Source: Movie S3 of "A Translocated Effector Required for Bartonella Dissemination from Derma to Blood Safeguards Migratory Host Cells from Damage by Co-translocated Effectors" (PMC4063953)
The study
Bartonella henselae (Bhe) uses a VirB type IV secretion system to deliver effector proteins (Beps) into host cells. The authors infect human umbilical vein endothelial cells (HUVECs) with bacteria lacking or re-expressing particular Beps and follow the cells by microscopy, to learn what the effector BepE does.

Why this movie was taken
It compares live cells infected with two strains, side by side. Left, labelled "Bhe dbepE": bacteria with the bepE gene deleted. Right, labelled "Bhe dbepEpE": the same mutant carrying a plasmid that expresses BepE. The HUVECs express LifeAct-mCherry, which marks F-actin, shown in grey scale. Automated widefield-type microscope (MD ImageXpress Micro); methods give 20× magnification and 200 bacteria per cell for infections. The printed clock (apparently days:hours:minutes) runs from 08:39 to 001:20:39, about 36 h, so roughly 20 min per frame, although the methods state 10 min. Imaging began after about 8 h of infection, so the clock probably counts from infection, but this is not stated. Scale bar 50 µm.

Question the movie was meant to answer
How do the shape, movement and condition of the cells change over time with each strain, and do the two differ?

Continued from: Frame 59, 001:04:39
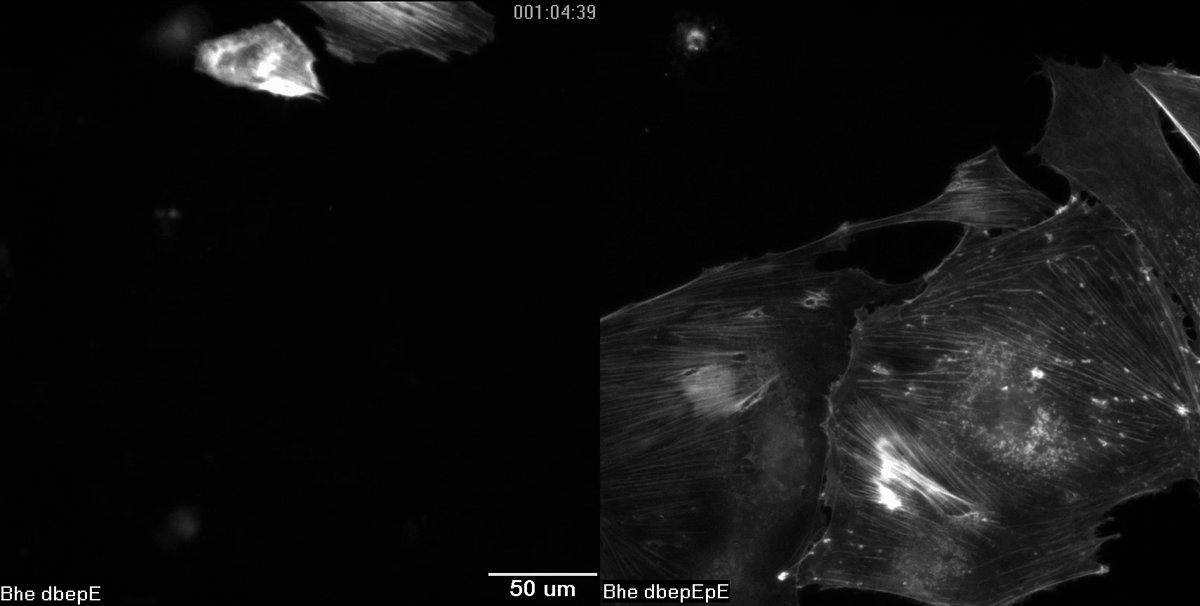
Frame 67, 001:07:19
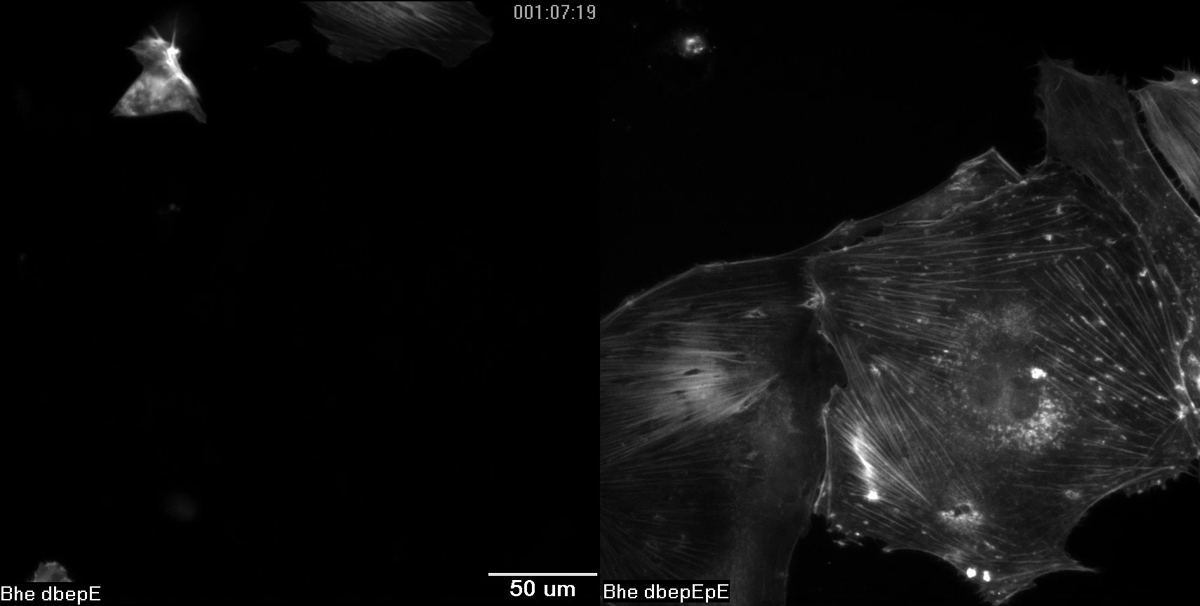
The HUVEC without BepE sheds another piece of itself, again because one end stays anchored while the rest moves off. The body shifts about 35 µm away from its fibre-rich neighbour. By 05:39 the trailing side is a tapering LifeAct-rich arm, by 06:19 a thread, and by 06:39 it has parted, leaving a small scrap. The cell then pinches into an hourglass with a spiky upper lobe, so another division is possible. It is now much smaller, probably partly through repeated losses, but it still moves. A motile-looking body slides in from the edge after 05:39; it could be another cell or a fragment.

With BepE, the opening nearly closes. The main agent is now the neighbour, whose ruffling margin advances over the upper cell's lamella and into the opening, leaving small slits by 06:39, while the thin strand never snaps. The neighbour's lower corner retracts without a long tail, leaving at most puncta. Its actin patch shrinks to a short bar as fine fibres spread from it, suggesting continued remodelling into stress fibres.

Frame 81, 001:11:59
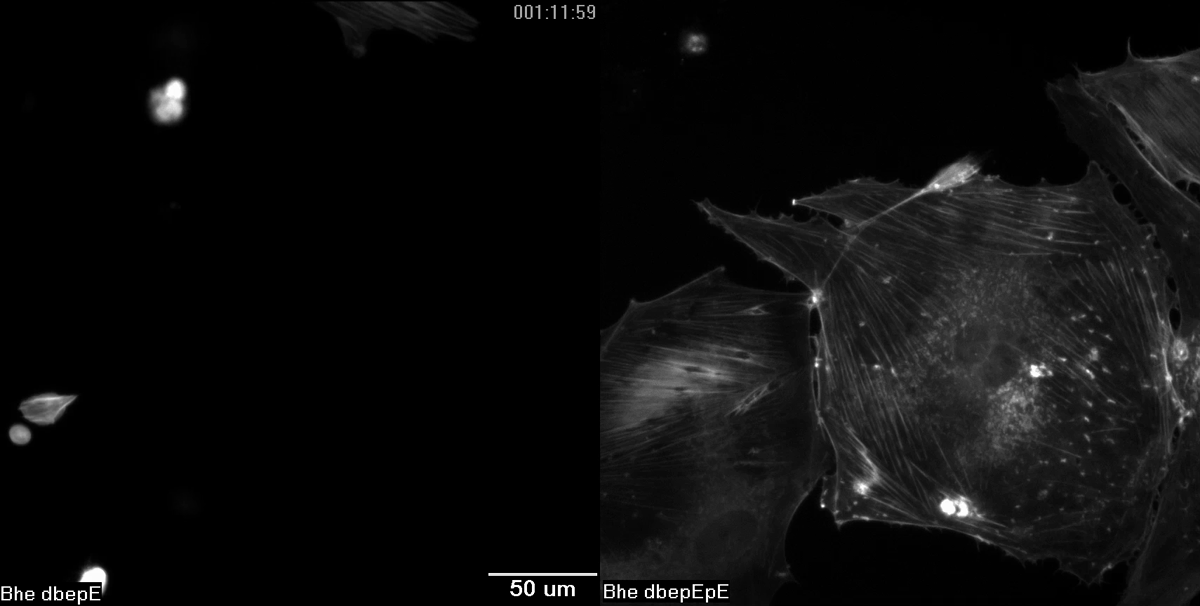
Without BepE, the surviving HUVEC finally stops migrating. Rather than splitting at its waist as I expected, it collapses into a compact, lobed body by 07:59 and never respreads, probably dying or losing adhesion. Mitosis is unlikely after four hours without respreading, but no death marker is present. The body entering from the edge now looks like part of a second cell. Its forked protrusion is held to a bright rounded mass by a thread at 08:39, breaks free by 08:59 as a dumbbell, and the dumbbell parts by 09:19. One piece rounds up; the other keeps crawling, then narrows. Fragmentation therefore probably isn't unique to one cell.

With BepE, a similar tether forms. The upper cell's margin withdraws, and the strand above the former opening becomes a thread roughly 80 µm long, linking that cell's corner to a LifeAct-rich tuft it has left behind; the thread remains unbroken at 11:59. The neighbour fills its concave lower margin and extends lamellae past the thread. Its radial fibres shorten into dashes as the edge focus disperses, suggesting load is redistributed around a spread, intact cell.

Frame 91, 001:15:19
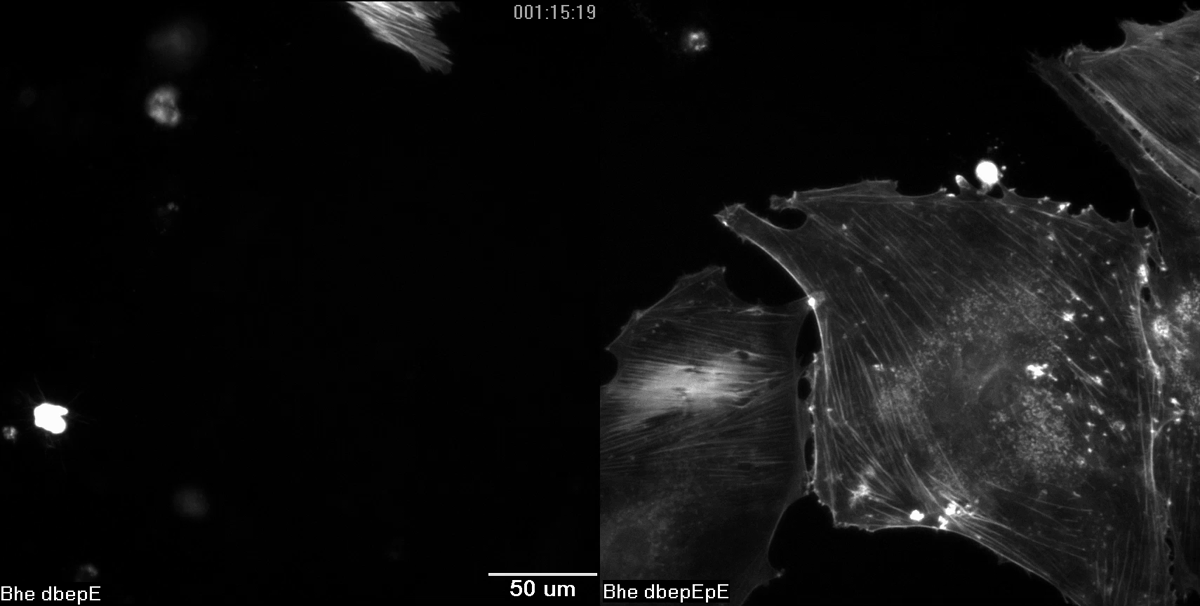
Without BepE, the last small crawling piece now collapses too. It is still spread with clear fibres at 12:39, contracts and pushes out rounded blebs from 13:20, and is a bright lobed body by 14:19; by 15:19 fine retraction fibres mark its former outline. It thus loses its spread shape within about an hour and a half. The small rounded piece beside it contracts as well, then abruptly becomes a sharp, granular remnant by 15:19. The collapsed main cell had faded to a granular remnant by 12:39, probably because its membrane leaked or it partly lifted out of focus. Blebbing and fading favour death over a pause, though no death marker is present. The fibre-rich neighbour at the field's edge still holds its stress fibres, so the outcome isn't uniform.

With BepE, the tether does break: by 12:39 the LifeAct-rich tuft has balled up, and by 14:19 it is a compact body about 10 µm across, with specks around it by 15:19. Tearing therefore happens with BepE too. The tuft is a severed piece of the upper cell, whose body stays spread beside the neighbour with its fibre-rich patch intact. The large neighbour also stays spread, gathering fibres into dense bundles along its borders with the cells on either side, probably as tension builds there.

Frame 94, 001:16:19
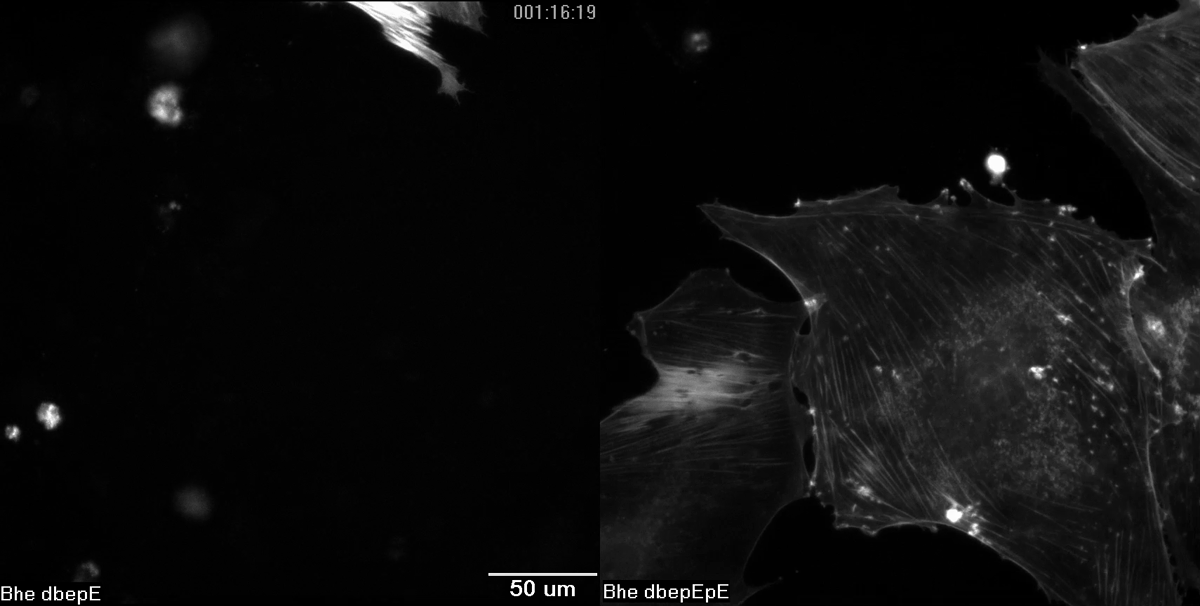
Without BepE, the last small piece has probably lysed. It drew its lobes and retraction fibres into a smooth, LifeAct-bright sphere by 15:59, and within 20 minutes only a dim, granular remnant stayed in place. The remnant is still sharp, so membrane rupture with loss of soluble marker fits better than drift out of focus. The main cell and the small rounded piece faded similarly, strengthening my reading of death there, though no death marker is present. The fibre-rich neighbour, long the stable exception, now changes: its corner reaches about 13 µm farther and ends in a splayed tip on a narrowing neck, while its stress fibres bunch. They also brighten, but so do the inert remnants, so this needn't mean actin assembly. This may be another anchored arm under tension, but it hasn't severed.

With BepE, the large cell fills the notch beside its upper corner and bundles actin along its free edge. The upper cell, now reduced and lying beside it, pulls its outer margin inward roughly 20 µm without leaving a tail. Both remain spread, and the balled-up tuft stays bright, so it has not visibly lysed.

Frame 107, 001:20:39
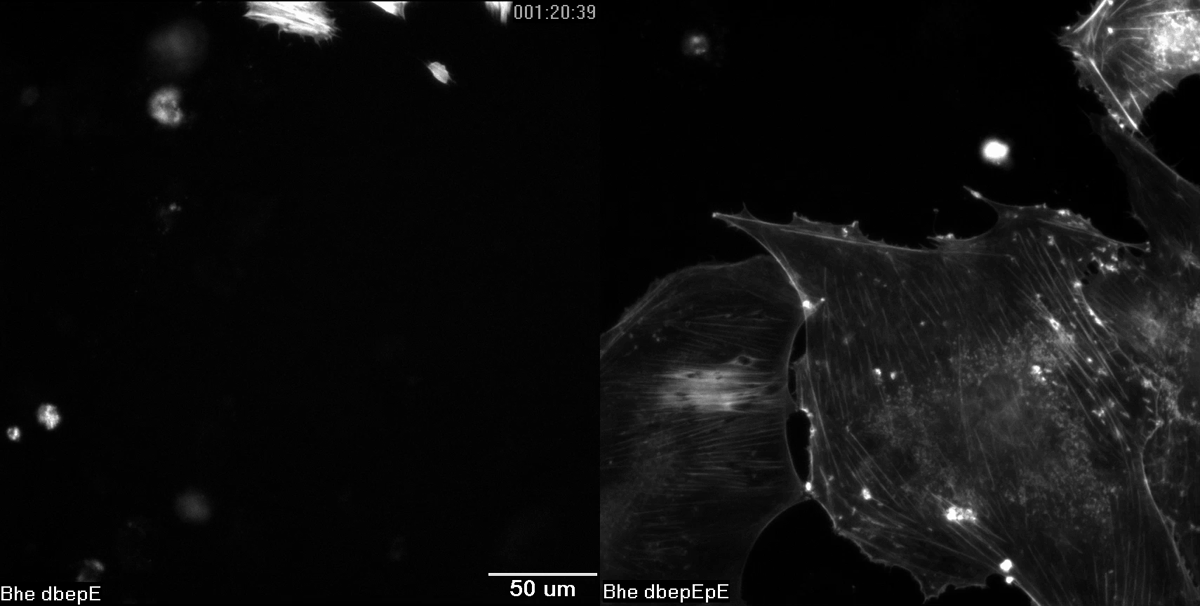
Without BepE, the last fibre-rich HUVEC also tears, confirming the anchored arm I suspected. Its stress fibres pull the body sideways along the field's edge while the splayed tip holds. The neck thins to a strand by 18:39 and has parted by 19:19, and the stranded tip then shrinks into a LifeAct-bright scrap about 12 µm long. The body keeps its fibres and moves mostly out of view, so its fate is unknown. A cell that looked stable for over a day thus fails in the same way, which makes poor coordination between contraction and rear release more plausible as a shared trait of this strain.

With BepE, tension is mostly resolved without tearing: the large cell's free edge bows inward, leaving short actin-tipped retraction fibres, while its lower margin spreads. The upper cell re-extends, so its earlier inward pull was reversible and it has survived the loss of its tuft. A fibre-rich cell beyond the third cell, at the field's corner, contracts and brightens as a gap opens beside it. BepE apparently doesn't abolish contraction or tearing, but large cells remain spread; with so few cells, that difference is suggestive only.

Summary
A migrating endothelial cell must release its rear as its front advances, balancing myosin contraction against adhesion. In the field without BepE, the followed HUVEC kept crawling and contracting but repeatedly left anchored parts behind. It lost a small scrap by 14:19, and its rear half drew out to a roughly 85 µm tether (20:19) that had parted by 20:39. Further tails and arms parted by 23:59, 02:19, 03:59 and 06:39 the next day. The shrunken cell collapsed by 07:59 and faded by 12:39, probably dying. A protrusion of a second cell at the edge broke free and split (08:59–09:19); one piece later blebbed, rounded and faded by 16:19. The last fibre-rich cell, steady for over a day, tore off an arm by 19:19.

With BepE, the large HUVECs stayed spread, rebuilt stress fibres, and mostly withdrew corners without long tails. An opening appeared in the upper cell's thin lamella (21:59), grew to about 85 µm, and was largely covered by 07:19, partly by that cell but mainly by the neighbour's advance. The strand beside it became a tether that broke by 12:39, costing the upper cell a small tuft, but its body stayed spread to the end.

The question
The movie answers partly. Its course is clear: without BepE, cells stretch, sever and collapse, leaving mostly remnants and one partly visible fibre-rich cell (compare 08:39, 00:19, 07:19 and 20:39). With BepE, cells remodel but remain broadly spread at 20:39. This suggests that BepE protects migrating cells, perhaps by helping rear release keep pace with contraction, against damage that other Beps cause. The study's companion movies agree: cells infected with a ΔbepDEF strain also draw out tethers and sever, cells with BepE added back stay spread, and sampled frames of uninfected cells show movement without such losses. From other work, BepC delivered alone fragments HUVECs through poor rear detachment, and BepE counterbalances this (PMC7842960). This movie alone doesn't prove it. Only a few cells are visible, starting size and density differ, it has no uninfected or VirB-deficient field, and death is inferred from shape and marker loss. Tearing also occurs with BepE. Plasmid expression may exceed natural levels.

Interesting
1. Cells without BepE sever at protrusions as well as rears (arm lost by 02:19). Contraction may cut across competing fronts, so the defect could lie in polarity rather than adhesion turnover alone. Moderate confidence. Test: image paxillin and a RhoA sensor together, then inhibit ROCK; delete bepC, whose product activates RhoA through GEF-H1 (PMC7842960).

2. Detached pieces often round up, then fade or vanish within one or two frames, and one blebs first. This could be lysis or simple detachment; in other work, fragments caused by BepC alone showed neither blebbing nor lysis (PMC7842960), so late death here may have another cause. Low to moderate confidence. Test: a nuclear label, propidium iodide and a caspase reporter.

3. With BepE, a compact actin patch keeps its form for about 13 h of imaging, then splays into fibres from about 22:19. It could be a bacterial uptake structure (invasome) being remodelled, or a stress-fibre organising centre. In the companion movies, LifeAct gathers at some fluorescent bacterial clumps in wild-type infection, and similar bright patches form without BepE, so the patch is probably not a BepE effect. The remodelling is clear; its identity is not. Test: fluorescent bacteria with LifeAct, plus inside/outside staining, comparing patches in uninfected cells.

